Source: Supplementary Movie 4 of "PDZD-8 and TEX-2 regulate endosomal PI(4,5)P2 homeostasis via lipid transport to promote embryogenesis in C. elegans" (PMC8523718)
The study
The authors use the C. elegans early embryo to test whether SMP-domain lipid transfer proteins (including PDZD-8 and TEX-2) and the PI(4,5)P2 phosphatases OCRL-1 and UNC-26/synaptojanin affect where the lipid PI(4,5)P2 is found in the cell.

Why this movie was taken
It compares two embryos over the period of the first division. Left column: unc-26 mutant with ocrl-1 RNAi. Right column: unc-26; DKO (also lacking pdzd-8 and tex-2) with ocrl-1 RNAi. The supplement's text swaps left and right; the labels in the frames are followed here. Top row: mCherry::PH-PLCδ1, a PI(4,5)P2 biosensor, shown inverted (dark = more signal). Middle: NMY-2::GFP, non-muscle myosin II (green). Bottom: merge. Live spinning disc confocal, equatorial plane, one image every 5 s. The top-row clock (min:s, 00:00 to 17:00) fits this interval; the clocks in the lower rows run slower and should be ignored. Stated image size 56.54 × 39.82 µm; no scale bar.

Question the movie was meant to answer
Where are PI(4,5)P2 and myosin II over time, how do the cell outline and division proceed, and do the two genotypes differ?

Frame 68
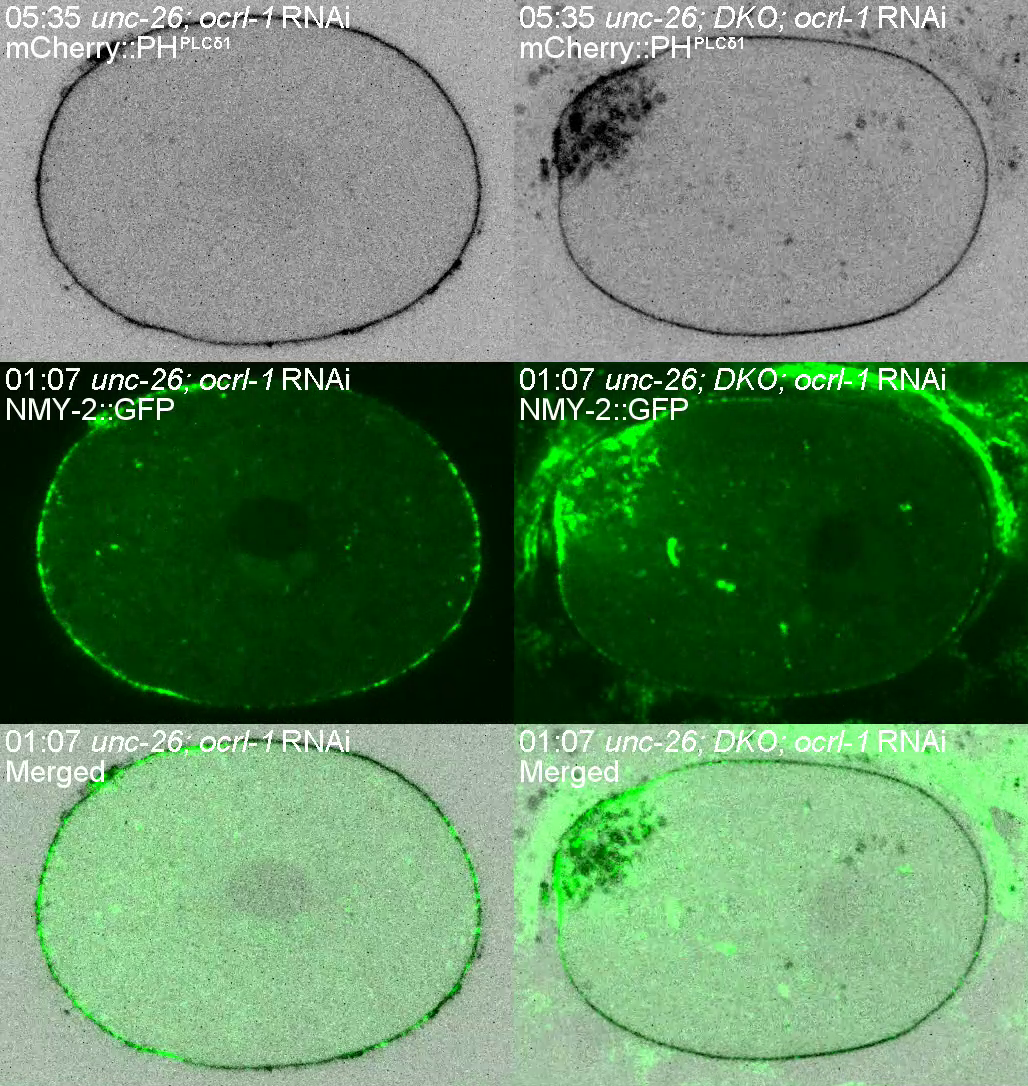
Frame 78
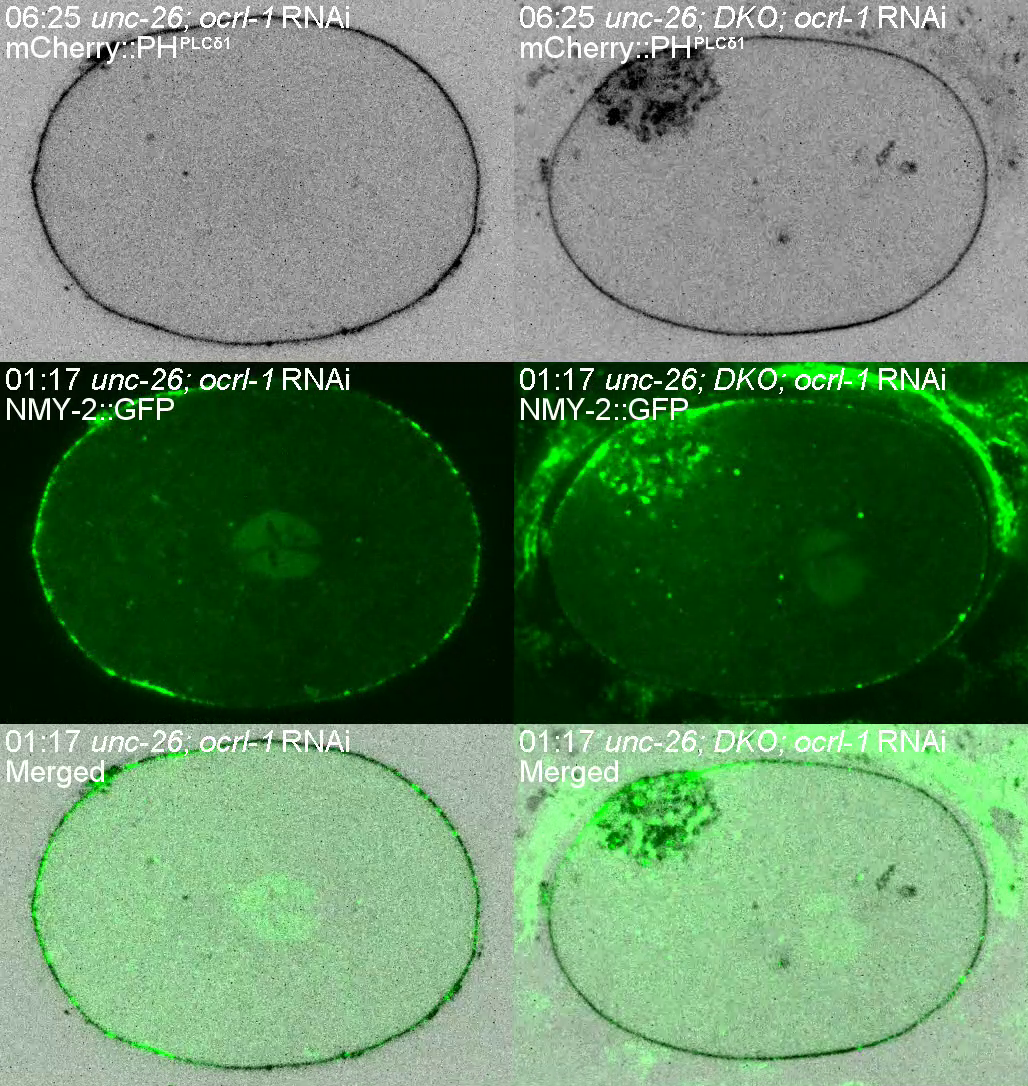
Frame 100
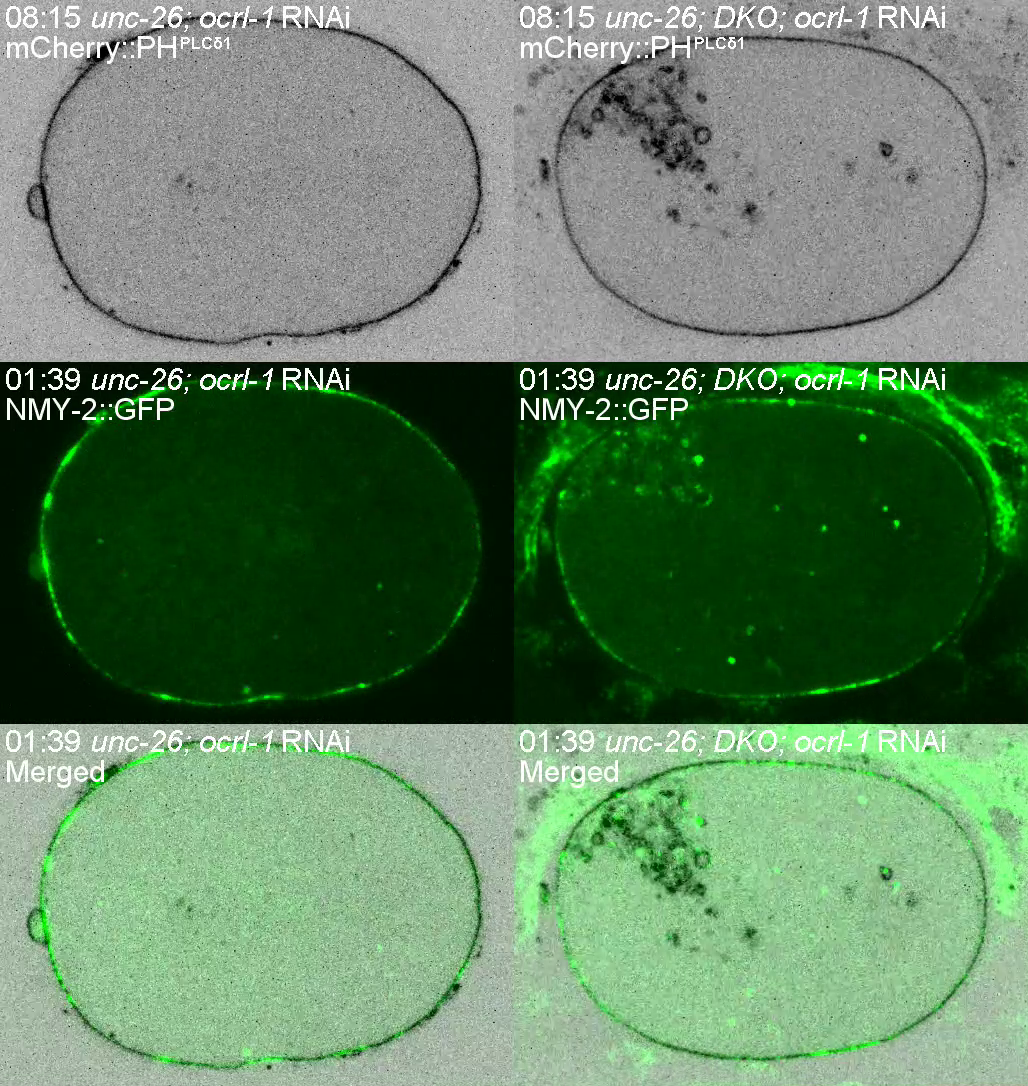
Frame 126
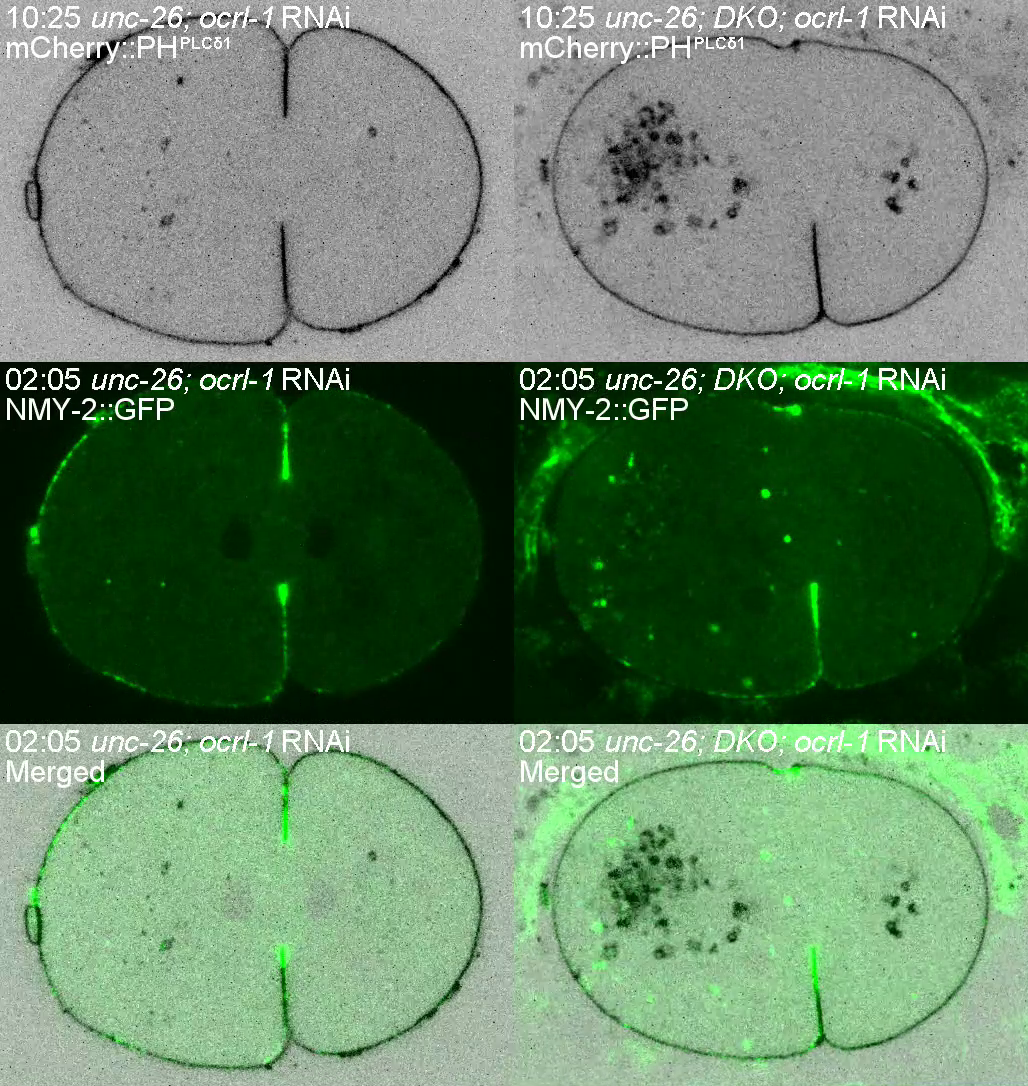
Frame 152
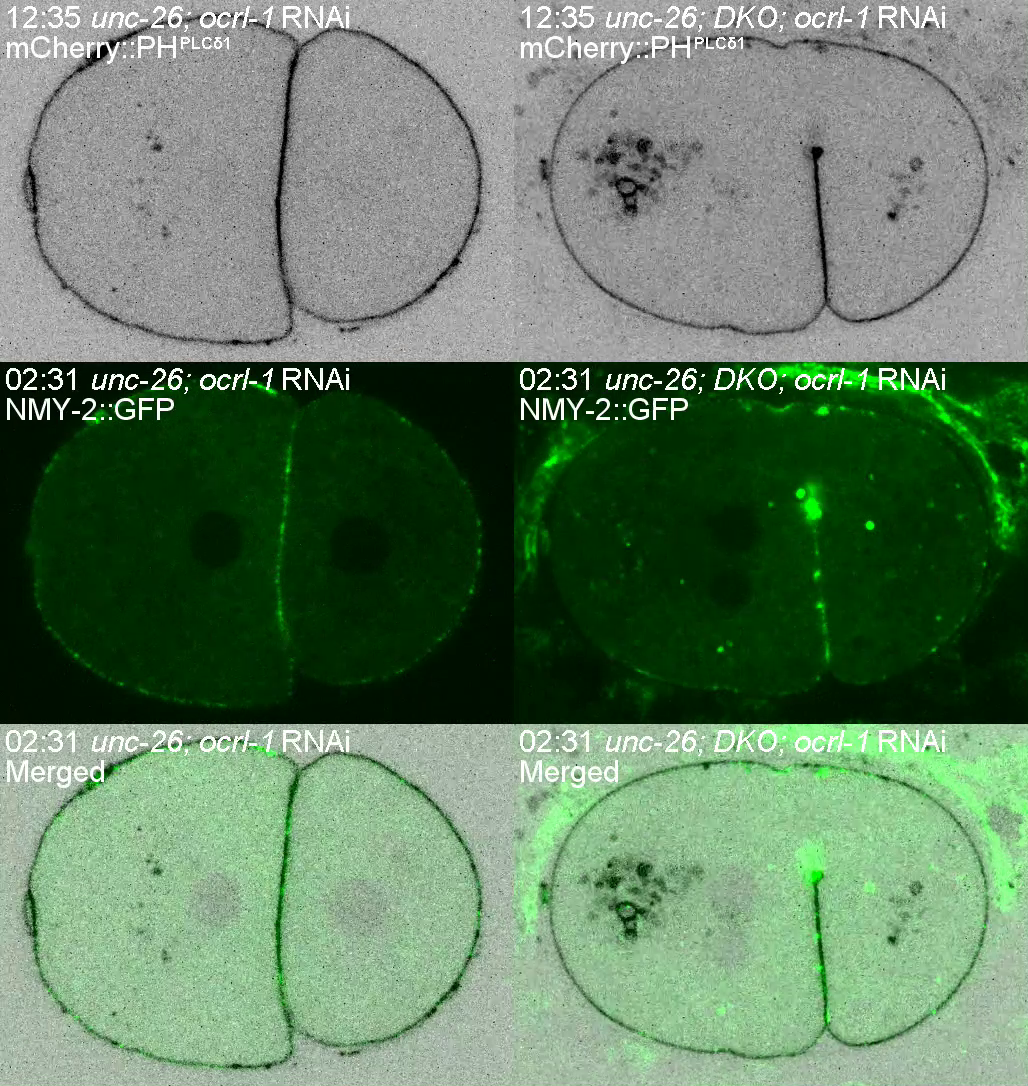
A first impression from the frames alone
The vesicle cap leaves the cortex only after its NMY-2 falls, as if actomyosin had been tethering it. Seen: while NMY-2 is strong in the cap (about 04:20 to 06:45) the vesicles stay pressed against the cortex and slide along it with a cortical NMY-2 patch. NMY-2 dims from about 06:50, the cap loosens near 07:55, and by about 10:10 the mass sits inside the anterior half. Inference: actomyosin may hold the vesicles to the cortex and tow them, and its loss may hand them over to microtubule-based inward transport. The order fits, but growth of the anaphase aster could pull them off independently.

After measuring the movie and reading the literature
Vesicle cap leaves the cortex as myosin fades
In one mutant worm embryo, a cap of PI(4,5)P2-rich vesicles rides along the cell edge with myosin and then moves inward at about the time the chromosomes separate; myosin begins to fade earlier but is only about half gone when the inward step comes, and nothing in the movie tests whether myosin was holding the cap.

What cannot be tested comes first: these movies carry no microtubule marker and no myosin or dynein perturbation, so the cause of the cap's departure is undecided. The order of myosin loss and departure rests on 1 of 1 embryo; departure itself is seen in 2 of 2 embryos of this genotype that I opened.

Seen: in the unc-26; DKO; ocrl-1(RNAi) embryo, PI(4,5)P2-positive vesicles form a cap on the anterior cortex. From frame 49 to 81 the cap and a patch of cortical NMY-2 slide together from about 185 to 225 degrees, and both later reverse. NMY-2 on the cap is half lost by frame 93 and at the rim by 95; half of the inward movement is reached at 98 and half-loss of contact at 105. The loss is graded, though. Deepening starts as early as cap NMY-2 starts to fall and before rim NMY-2 does, and the sharp inward step at 95-97 comes with roughly half of the myosin left. Flat cytoplasmic GFP and PH sum argue against bleaching and focus loss.

Inferred: cortical myosin falls over the same frames in the one control embryo, which has no cap, so the fall is probably a cell-cycle event. The control's chromosomes separate between 88 and 92; the mutant's anaphase is inferred from similar nuclear breakdown. The inner face of the cap stretches toward the spindle while the outer face stays attached, and Movie 11 shows a similar stream. That favours pulling. Against it, particle image velocimetry gives mixed inward speeds at 92-106, clear inward motion only at 107-112, and at a few um/min; in Movie 11 half of the subcortical zone is still covered at frame 133.

For a tether, vesicles left near the cortex keep more NMY-2, and at 100-112 the relation has the expected sign. Against it, at 81-100 vesicles with more NMY-2 do not move in more slowly, NMY-2-bright vesicles lie deep in cytoplasm, and NMY-2 often stays on a vesicle only about 10 s.

The source states peripheral clustering and NMY-2 dissociation, and its Fig. 4a shows this embryo with the cluster later inside. Myosin-dependent anterior endosomes and dynein-driven inward movement at anaphase are known. What remains new is the measured order and joint sliding, in one embryo.

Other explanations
1) Myosin tether whose loss is the trigger (the reader's reading), about 20%; untested. FOR: half-loss of NMY-2 leads half-departure (1 of 1 embryo); the cap moves with the cortical NMY-2 patch; vesicles within 3 um of the cortex keep more NMY-2 than those deeper than 5 um (22 vs 3.6 at frame 105; 21 vs 1.5 at 109); at 100-112 NMY-2 falls with depth (rho -0.75) and the partial relation of inward speed to NMY-2 is -0.18, the sign a tether predicts. AGAINST: at 81-91 and 92-100, when release should occur, that partial r is +0.12 and +0.07, i.e. no holding effect (windows overlap, so n is inflated); the near/far difference may be the result of cortical position; NMY-2-bright vesicles also sit deep in cytoplasm at 60-70; NMY-2 often stays on one vesicle only about 10 s; rim NMY-2 starts to fall after depth starts to rise; in the source's Fig. 4c (n=14) mean cytoplasmic myosin does not show a sharp drop at entry into cytokinesis; in one Supplementary Fig. 4a embryo a small cluster is at the anterior cortex in mitosis with little NMY-2 visible (one still).
2) Cortical flow or whole-cortex rotation carries the cap, with no specific tether, and the reversal and spreading loosen it: about 20%. FOR: neighbouring rim NMY-2 foci slide and reverse with the cap; motion at 92-101 is mostly tangential (-3 to -6 um/min). AGAINST: does not by itself explain the later inward departure.
3) Focus or out-of-plane movement mimicking detachment, about 10%. AGAINST: constant PH sum, empty rim afterwards, departure also in Movie 11.

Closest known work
Nearest, opened in passages: PMC1876258: wild-type EEA-1 endosomes become enriched at the anterior cortex, coincide with the NMY-2 domain at all stages, depend on actomyosin, and some run straight to the centrosome at 1.3 um/s. Same: myosin-dependent cortical endosome domain plus inward transport. Different: no PI(4,5)P2 vesicle cap, no ordered mass departure at mitotic exit.
PMC7401816, opened in passages: in one-cell embryos NMY-2 particles fade near the metaphase-anaphase transition; after anaphase onset myosin and PH-positive particles move inward, myosin at about 0.7 um/s and abolished in lin-5 RNAi. Different: small particles, not an endosome mass.
PMC8523718 (source), opened in part: same embryo; peripheral clustering and NMY-2 dissociation stated, departure shown but not discussed in the parts read.
Abstracts only: PMC5552355, PMC7759381 (dynein and aster-driven organelle movement), PMC6408333 (OCRL/IPIP27 PI(4,5)P2 vacuoles).
Left as new: the measured order of myosin loss and cap departure in one embryo, and the cap's co-sliding and joint reversal with the cortical NMY-2 patch.

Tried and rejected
Segmentation on the mCherry panel failed: label text hides the upper cap and the component broke up after frame 114; replaced by the merge red channel. Bleaching and vesicle loss rejected (flat cytoplasmic GFP and PH sum). Local NMY-2 as predictor of inward speed: weak, wrong sign for a tether at 81-100, right sign only at 100-112. PIV as proof of pulling at 92-106: failed, mixed sign. Movie 7 as control: ends before mitosis. Anaphase timing in the mutant and in Movie 11 could not be read directly.

